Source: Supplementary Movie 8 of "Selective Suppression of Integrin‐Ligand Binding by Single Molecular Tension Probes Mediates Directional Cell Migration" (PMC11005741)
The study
The authors plate mouse embryonic fibroblasts (MEFs) on fibronectin (FN)-coated glass carrying molecular tension probes. Each probe presents an RGDfK peptide that binds integrin αvβ3 and breaks at a set force: 12 or 56 pN (double-stranded DNA) or 198 pN (biotin-neutravidin with a PEG linker). They ask how this force limit affects cell behaviour and focal adhesion kinase (FAK) signalling.

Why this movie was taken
It films single cells on unpatterned surfaces, free to move in any direction. Eight greyscale panels, with no fluorescent marker described. Columns, left to right: 12 pN, 56 pN, 198 pN, and FN without probes. Top row: control. Bottom row: + PF573228, an inhibitor of FAK phosphorylation at Tyr397 (10 µM). The coloured line in each panel (green, blue, red, black by column) is a drawn cell track, already shown in full in the first frame. Images every 10 min for 6 h; printed clock 000 to 360 min. Scale bars 50 µm.

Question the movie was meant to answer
Does the force the integrin-ligand link can bear affect how cells move, and does blocking FAK phosphorylation make any difference?

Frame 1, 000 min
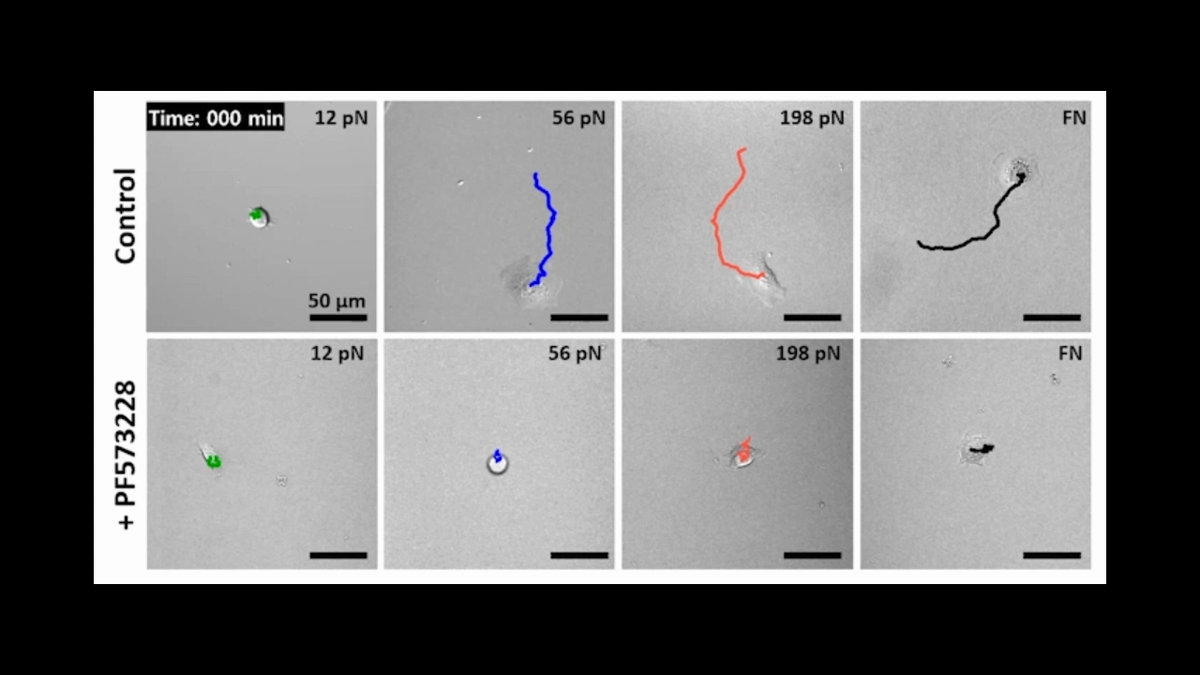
Each fibroblast moves by gripping the surface through integrins and pulling on them with actomyosin. A bond that holds lets talin unfold and recruit vinculin, so the adhesion grows, and FAK autophosphorylates at Tyr397 and docks Src; in other work this drives Rac-dependent protrusion and adhesion turnover. The probes cap the force on the αvβ3-RGD link: a 12 pN tether should rupture early in loading, while 56 and 198 pN tethers should let tension build. PF573228 tests whether force must pass through FAK signalling to produce movement, or whether firm grip is enough.

At time zero the cells already differ in adhesion. The untreated 12 pN fibroblast is compact and rounded, about 20 µm across, as expected if its bonds fail before adhesions mature. Those on 56 pN, 198 pN and FN have flattened into thin lamellae, so their links are bearing load. With inhibitor, the 56 pN cell is round, the 12 pN cell is small and elongated, and the 198 pN and FN cells are partly spread, so FAK inhibition has not abolished attachment. The pre-drawn tracks forecast roughly 100 µm of net travel for the three spread controls and little for the others, but no movement has been seen yet. With one cell per condition, rounding could also reflect late settling or mitosis.

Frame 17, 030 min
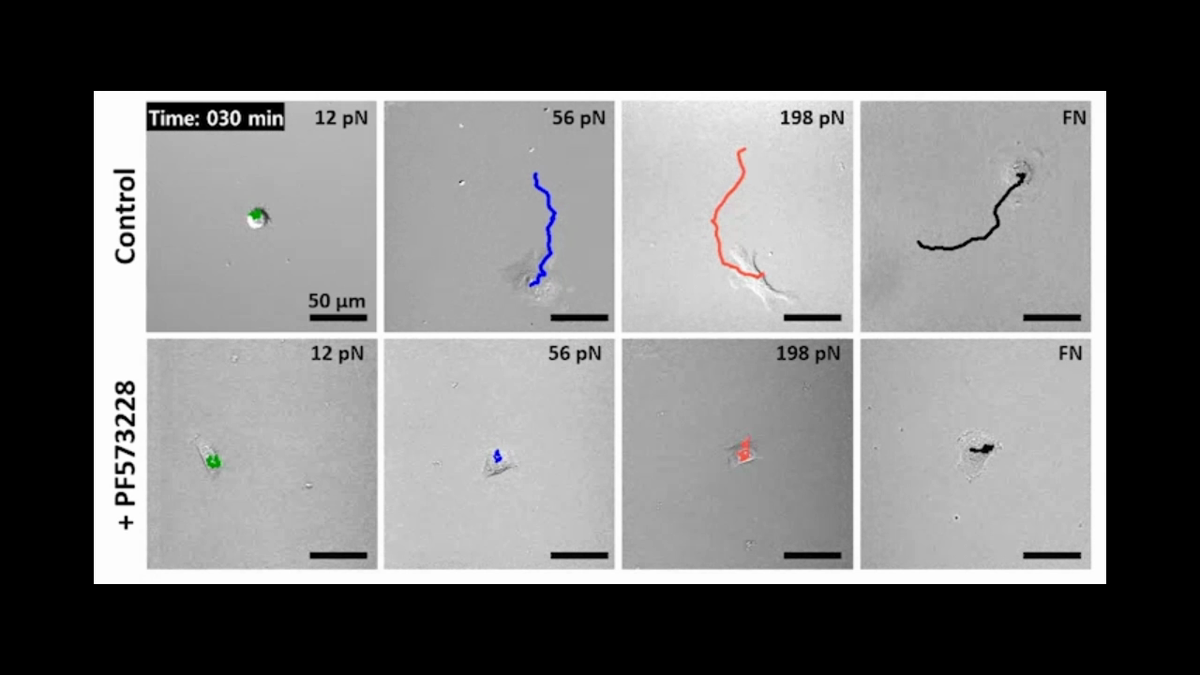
The inhibited 56 pN fibroblast is now spreading, so FAK activity is not needed to build a first grip on the surface. It went from round to teardrop-shaped by 10 min and to a flat, angular cell by 20 to 30 min. Integrins probably engaged and actin pushed the edge outward between anchored corners. Its initial rounding therefore looks like late settling rather than failed adhesion; no second daughter appeared to suggest division.

The untreated 12 pN cell still fails to flatten, showing only small irregularities at its margin, consistent with bonds rupturing before they can support a lamella. The untreated 198 pN cell broadens into pointed lobes on the side its track will follow, though brighter contrast exaggerates this. The lobes are probably lamella held between strong adhesions. The inhibited FN cell also spreads somewhat.

No cell has travelled far yet, so spreading and net migration are separating: inhibited cells can do the first, while the second remains untested.

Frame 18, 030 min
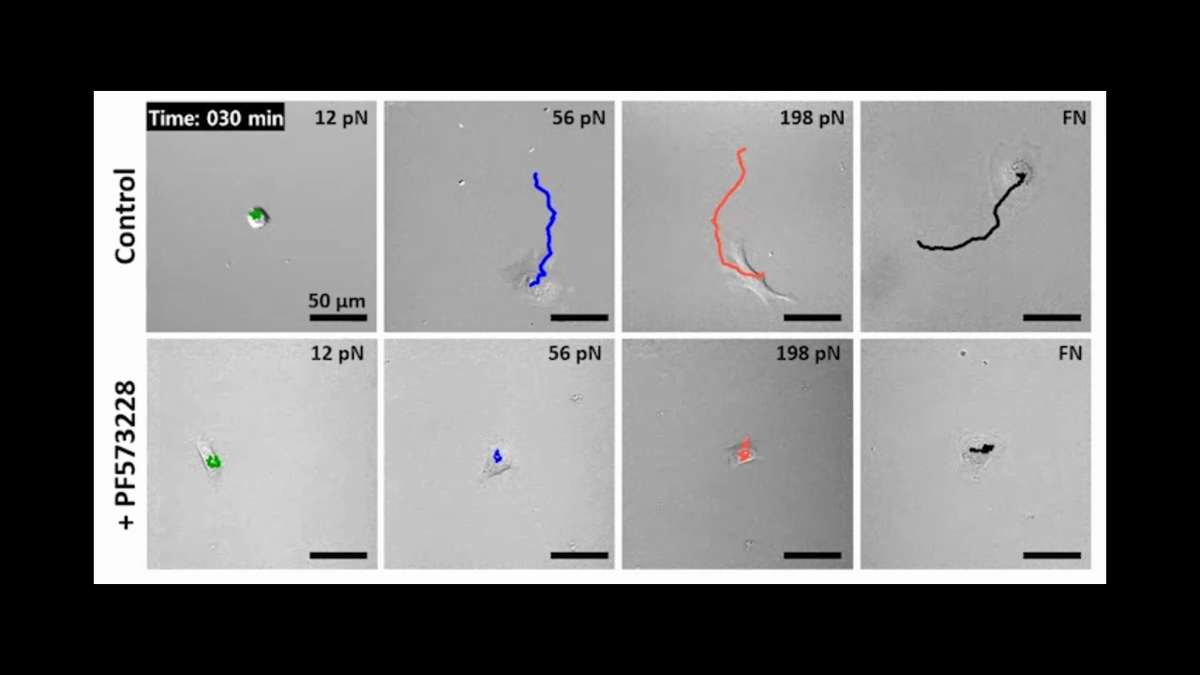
The printed clock has not advanced, so no speed can be read here, and no cell has clearly travelled. At most, the small differences reflect one imaging step.

The untreated 198 pN fibroblast keeps its drawn-out shape now that its panel has darkened, so its lobes are real and not just a contrast effect. It has broad lobes on the side its track will follow and narrow, forked points opposite, with smooth concave edges between them. Such edges usually mean that actomyosin is pulling the membrane taut between firmly held adhesions, so its links are probably bearing load and the cell may be polarising into front and rear.

The untreated FN fibroblast's thin lamella is easier to see around the cell body, though contrast may explain that. The inhibited FN cell's outline is fainter, which is too ambiguous to call retraction. The untreated 12 pN cell is still round, and the other inhibited cells remain attached in place, so the test of migration is still to come.

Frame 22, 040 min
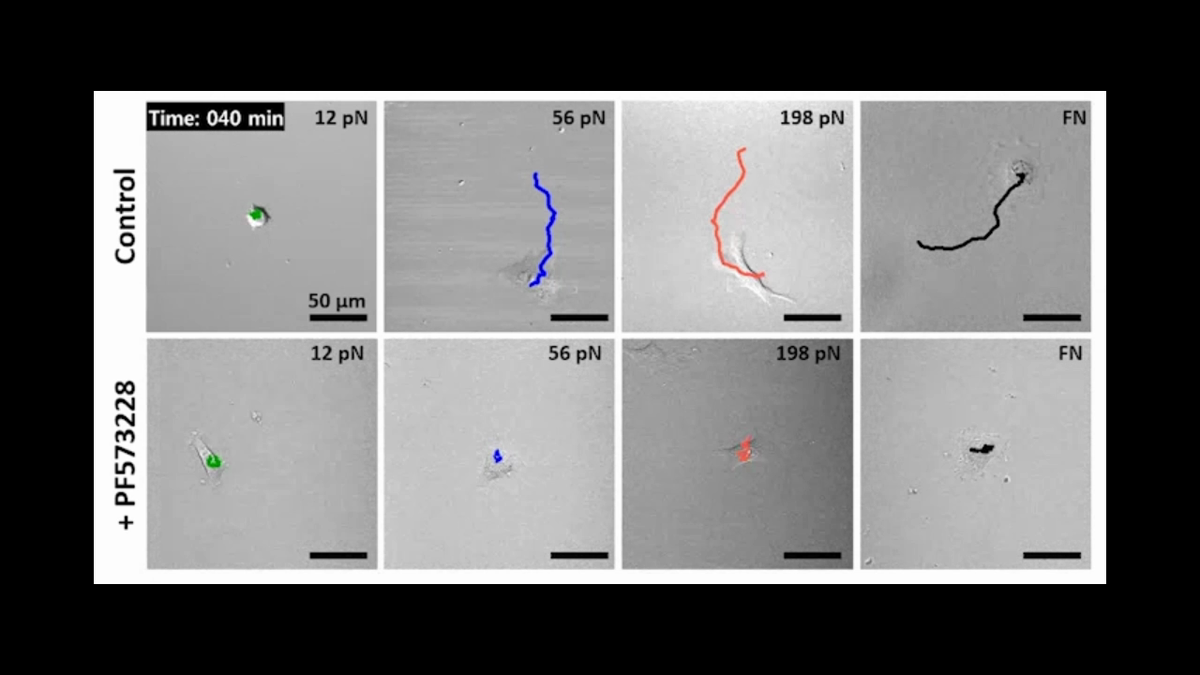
The fibroblasts are still reshaping around fixed attachments rather than travelling, and the inhibited 12 pN cell changes most clearly. It lengthens from roughly 35 to 50 µm, tapering at both ends while its body stays put. Actin probably extends the tips while adhesions hold them, so elongation can proceed with FAK phosphorylation inhibited. It also weakens my earlier reading that a 12 pN limit alone keeps a cell round: the untreated 12 pN cell remains rounded, but this one spreads. Contact with the underlying FN or cell-to-cell variation could explain the difference.

The untreated 198 pN fibroblast seems to push a thin lobe toward the bend in its track while its forked rear stays anchored, suggesting protrusion before rear release, although panel brightening exaggerates the edge. The inhibited 56 and 198 pN cells change outline without clear displacement. The untreated FN cell's fainter lamella cannot be called retraction, because its panel darkened.

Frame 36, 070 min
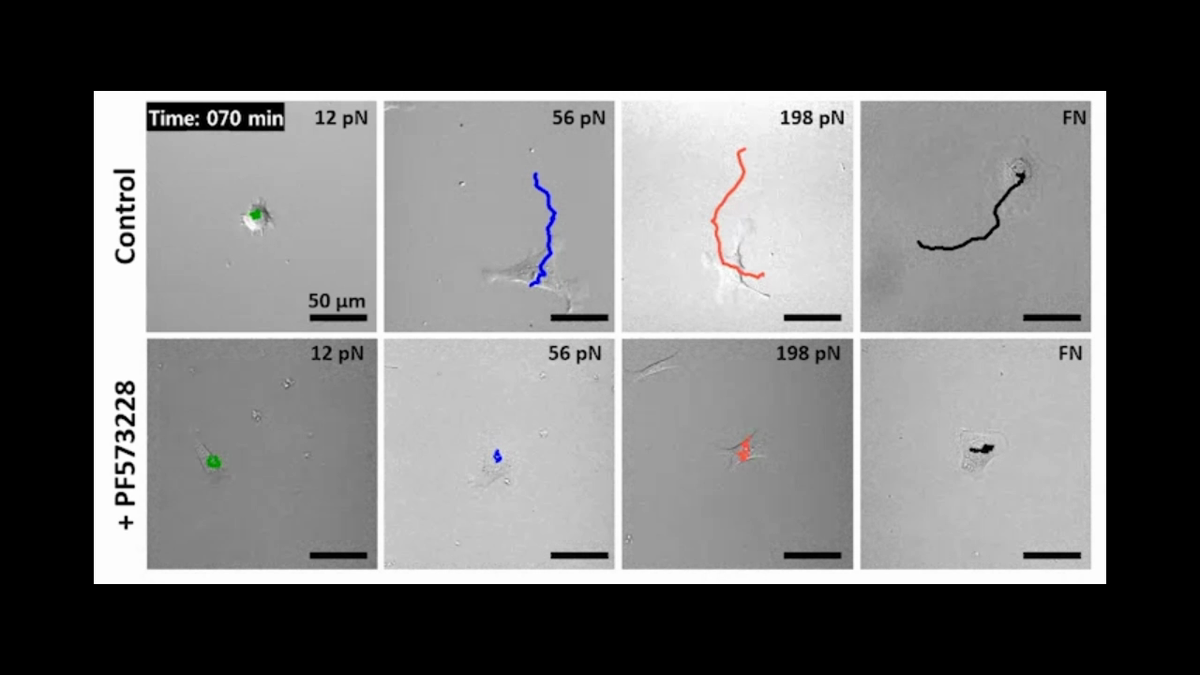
The untreated 198 pN fibroblast is starting to convert grip into travel. Its trailing process shortens by about 20 µm, mostly after 50 min, while its lobes stay extended toward the bend in its track. Actomyosin is probably pulling the rear free while newer front adhesions hold, so even very strong links can be released, perhaps by adhesion disassembly rather than tether rupture. The untreated 56 pN cell instead stretches to about 80 µm, with arms pulling in opposite directions and little net movement yet. The FN cell's thin lamella widens around a stationary body.

The untreated 12 pN cell, round until 50 min, then puts out short spikes all around its margin. It can protrude, so my picture of it as simply unable to spread was too strict; the protrusions probably fail to stabilise into a lamella.

With FAK inhibited, the FN cell becomes angular and the 198 pN cell star-shaped, suggesting they still pull on anchored corners, yet neither clearly leaves its place.

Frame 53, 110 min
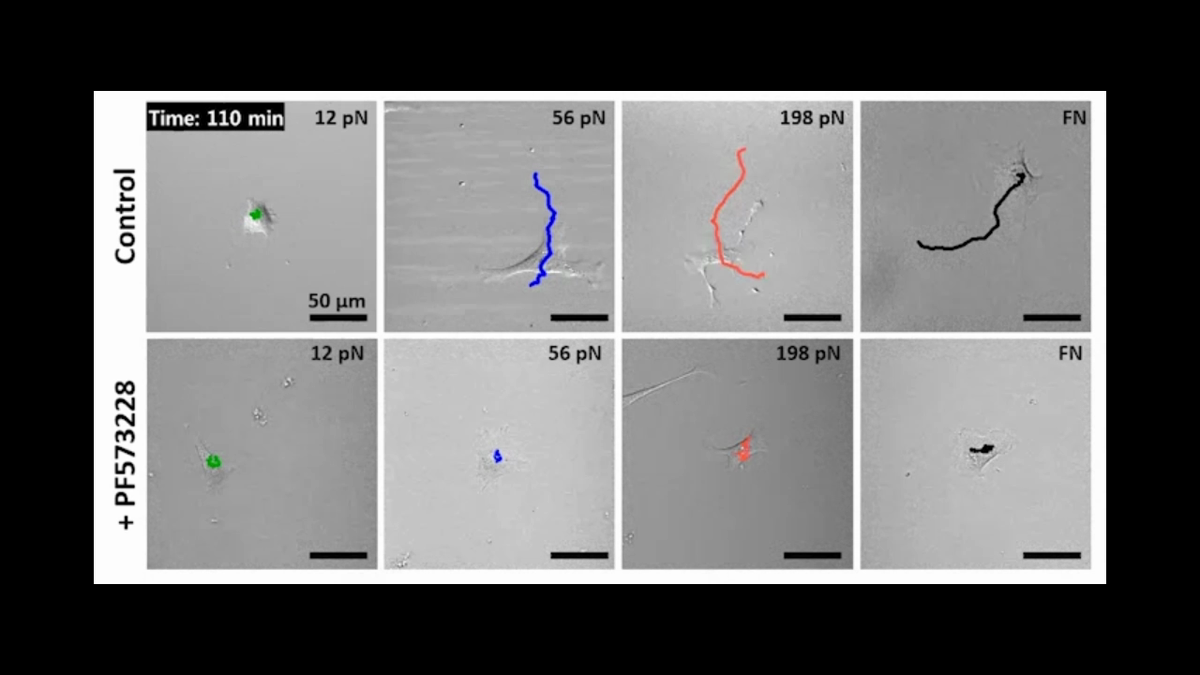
The untreated 198 pN fibroblast is losing its old attachments and shifting toward the bend in its track. Its trailing process thins by 80 to 100 min to a thread ending in a bead, and that bead is drawn about 10 µm toward the cell by 110 min. The rear tip has therefore let go of its original anchor, by tether rupture or adhesion disassembly, and contraction is probably reeling it in on a thread too fine to follow all the way to the body. The lobed arm on the far side of the track also draws out into a thin, beaded strand, so that protrusion lost the competition while new lobes form on the advancing side.

The untreated 56 pN cell pulls its rear into a taut arc about 100 µm across, probably contractile actin strung between two held ends, with a peak pointing along its track. The FN cell's round lamella becomes angular and its rear edge turns concave, but its body has barely moved; the 12 pN cell stays compact with spikes.

The tracked inhibited cells only reshape or shift slightly. Yet an untracked neighbour on inhibited 198 pN extends its tip about 35 µm while its broad part narrows, so FAK inhibition does not abolish directional protrusion.

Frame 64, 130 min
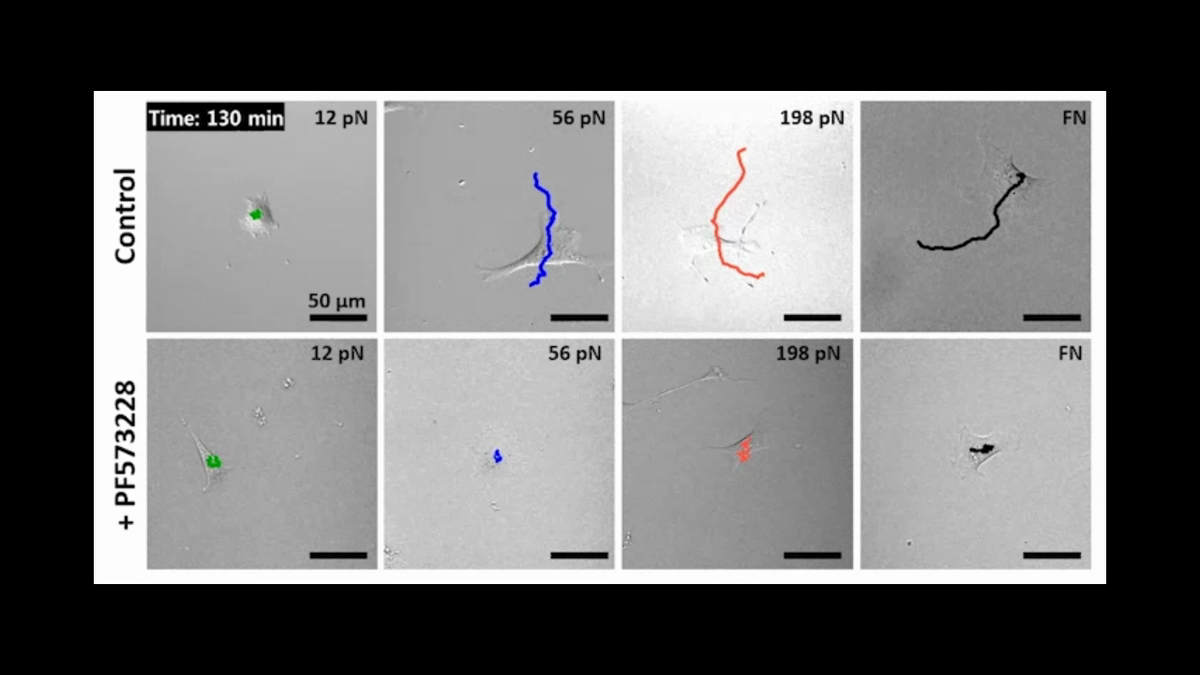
The untreated 198 pN fibroblast completes another cycle of protrusion and release. New lobes advance along its track by 120 min, and by 130 min a broad lamella faces the new direction while the old process opposite has thinned to a beaded strand still joined to the body. The bead on its rear thread is drawn in by a further 7 µm or so, and a fine thread shows ahead of it at 130 min, so the cell is still hauling on this released tip. Actin probably drives the new edge while contraction pulls older adhesions loose.

The untreated 56 pN cell fills the peak ahead of its arc with a wide, thin lamella, keeping the taut arc behind it. It has turned from opposing arms into a front and rear, so its links can support polarity too. The untreated 12 pN cell widens to about 35 µm with a jagged margin but stays put, so it spreads late without polarising. The FN cell begins to travel: its nucleus shifts by about 8 µm along the track, away from its concave rear edge.

The inhibited 12 pN cell lengthens to about 70 µm around a stationary body. The untracked inhibited 198 pN neighbour has drawn out into a thin strand and sends a fine process ahead of its tip. The bulge near the tip at 130 min coincides with granular material, so it is not evidence that cytoplasm or the cell body moved forward.

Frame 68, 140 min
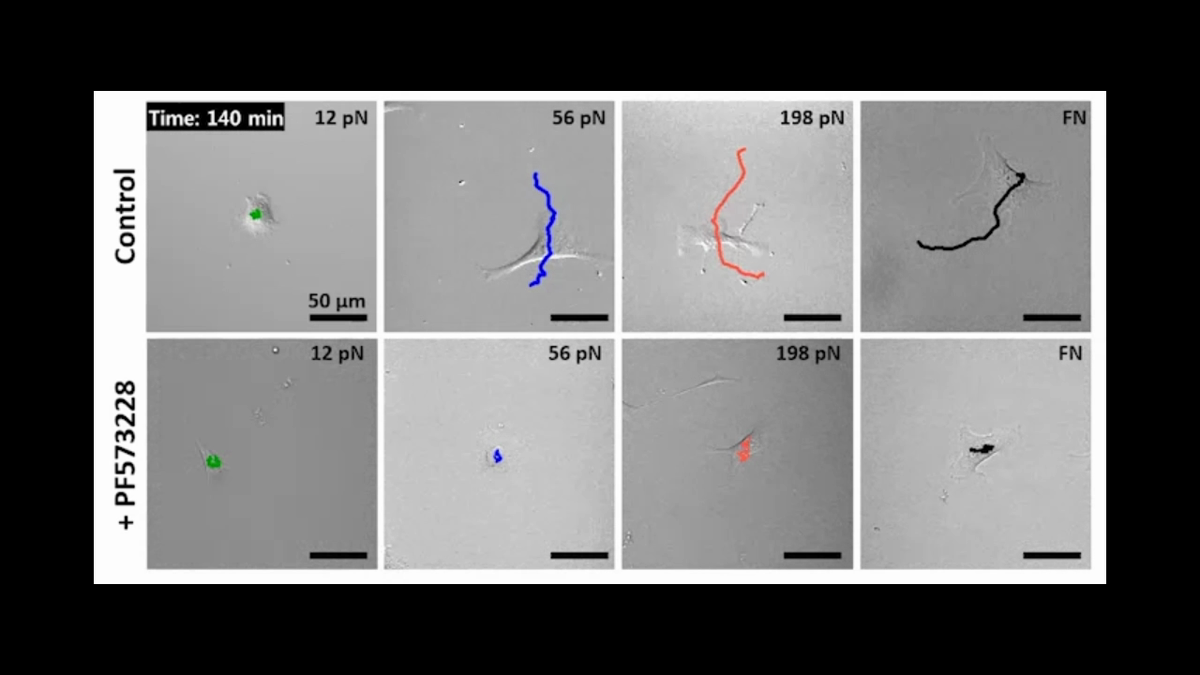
The untreated 198 pN fibroblast pauses to compete with itself, with thin lamella now on opposite sides of the track, spanning about 80 µm. Two released tips are still being reeled in: the bead on its rear thread moves about 5 µm, and a lower thread shortens by about 8 µm, drawing its end toward the body. The beaded strand on the far side stays joined to the cell. Firm grip at both fronts probably balances contraction, so hauling in old attachments does not yet yield travel.

The untreated 56 pN cell's rear arc creeps about 4 µm along its track, and the FN cell's broad lamella shows more clearly around a body that has hardly moved in this step. The untreated 12 pN cell has a wider, thinner rim.

The inhibited 12 pN cell shows only the inner part of its arms, but its panel has lost fine detail in this step, so this is no evidence that the tips let go. The inhibited 56 pN cell draws in its spread corners and rounds up, so the spreading it achieved without FAK activity was not kept. The untracked inhibited 198 pN neighbour's trailing process fades with the contrast, without clear advance.

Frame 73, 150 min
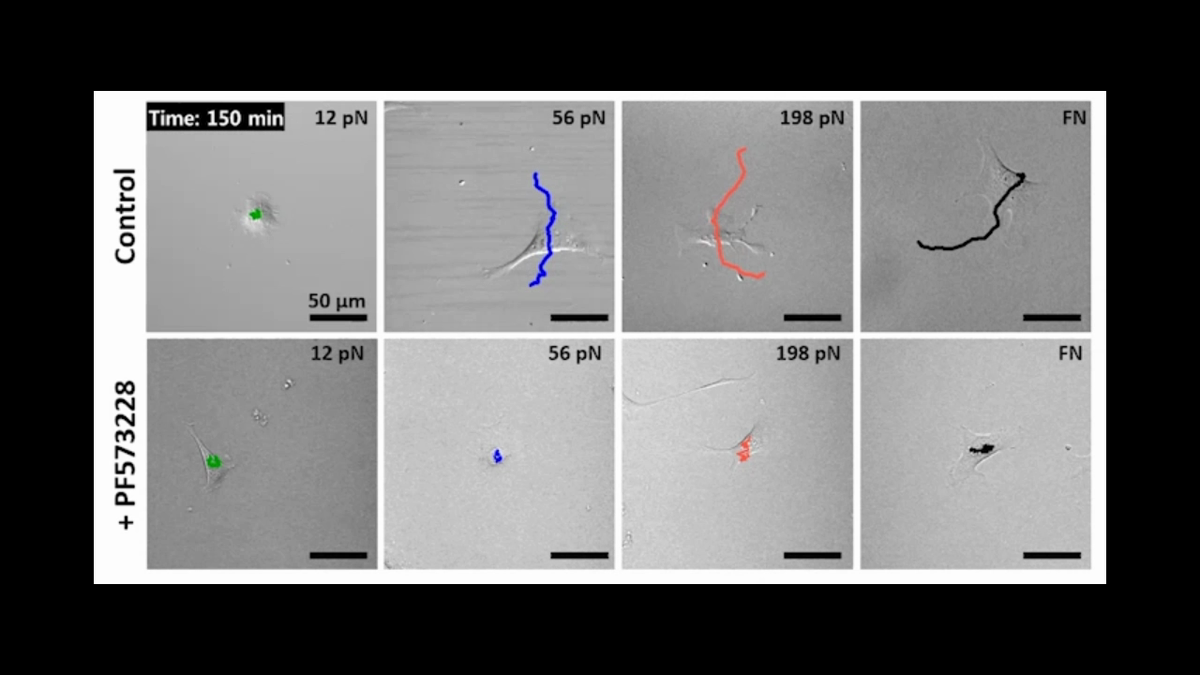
The inhibited 12 pN fibroblast spans about 60 µm, with a long taper on one side and a broader foot on the other, in almost the same orientation as at 130 min. Its arms have probably stayed attached throughout, so this cell can hold anchors at both ends without FAK activity and still not move. The untracked inhibited 198 pN neighbour's long trailing process is continuous too.

Among the untreated cells, the 12 pN fibroblast now has a thin lamella with fine spikes all around its body, about 40 µm across. Some of its protrusions are therefore consolidating, and a 12 pN limit does not stop it spreading, perhaps because other contacts with the FN coat share the load. The 56 pN arc moves about 5 µm along its track. A curved edge near the FN cell's track may be lamella extending toward its future path, but its body has hardly followed in this step. The 198 pN cell's lobes look shorter, but its panel darkened; its two trailing beads move in by another 5 to 6 µm, with the lower thread no longer visible.

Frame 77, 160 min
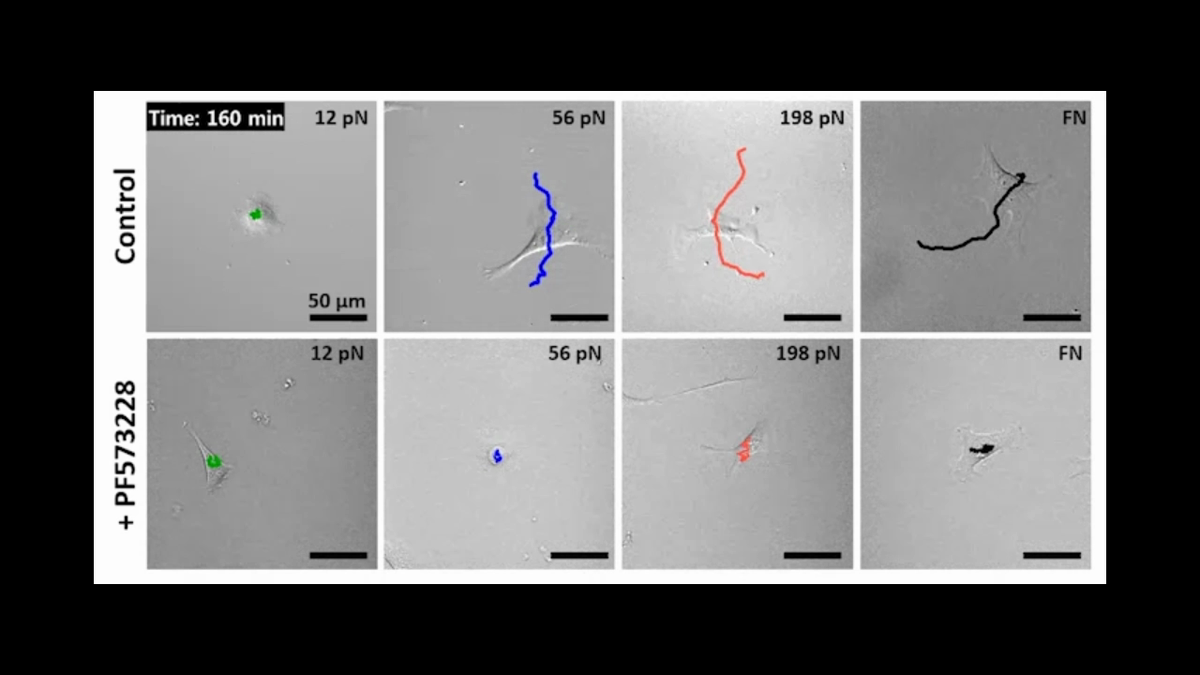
The untreated 198 pN fibroblast is finishing off another losing attachment. The beaded strand reaching back to one side of its track no longer links to the cell, leaving a short stub on the body and an isolated bead where its far end was held. Tension probably broke the strand near its base while the tip's adhesions kept their grip, so here the membrane gave way before the anchor. Bright contrast could hide a fine link, so the break needs confirming. The two released tips on the other side have been hauled about 20 µm from where they lay at 110 min and are now slowing or still. The cell keeps its thin lamella and opposite arm extended across the track, with little body movement so far.

The untreated 56 pN arc creeps on by a few micrometres, and the inhibited 12 pN arms hold their shape. The untreated 12 pN cell keeps a thin, roughly 40 µm lamella around a body that has not moved, so it spreads without polarising. The inhibited FN cell's angular, cornered outline shows better without displacement: it spreads and probably pulls, but does not travel. The inhibited 56 pN cell stays rounded, having lost the area it had gained.

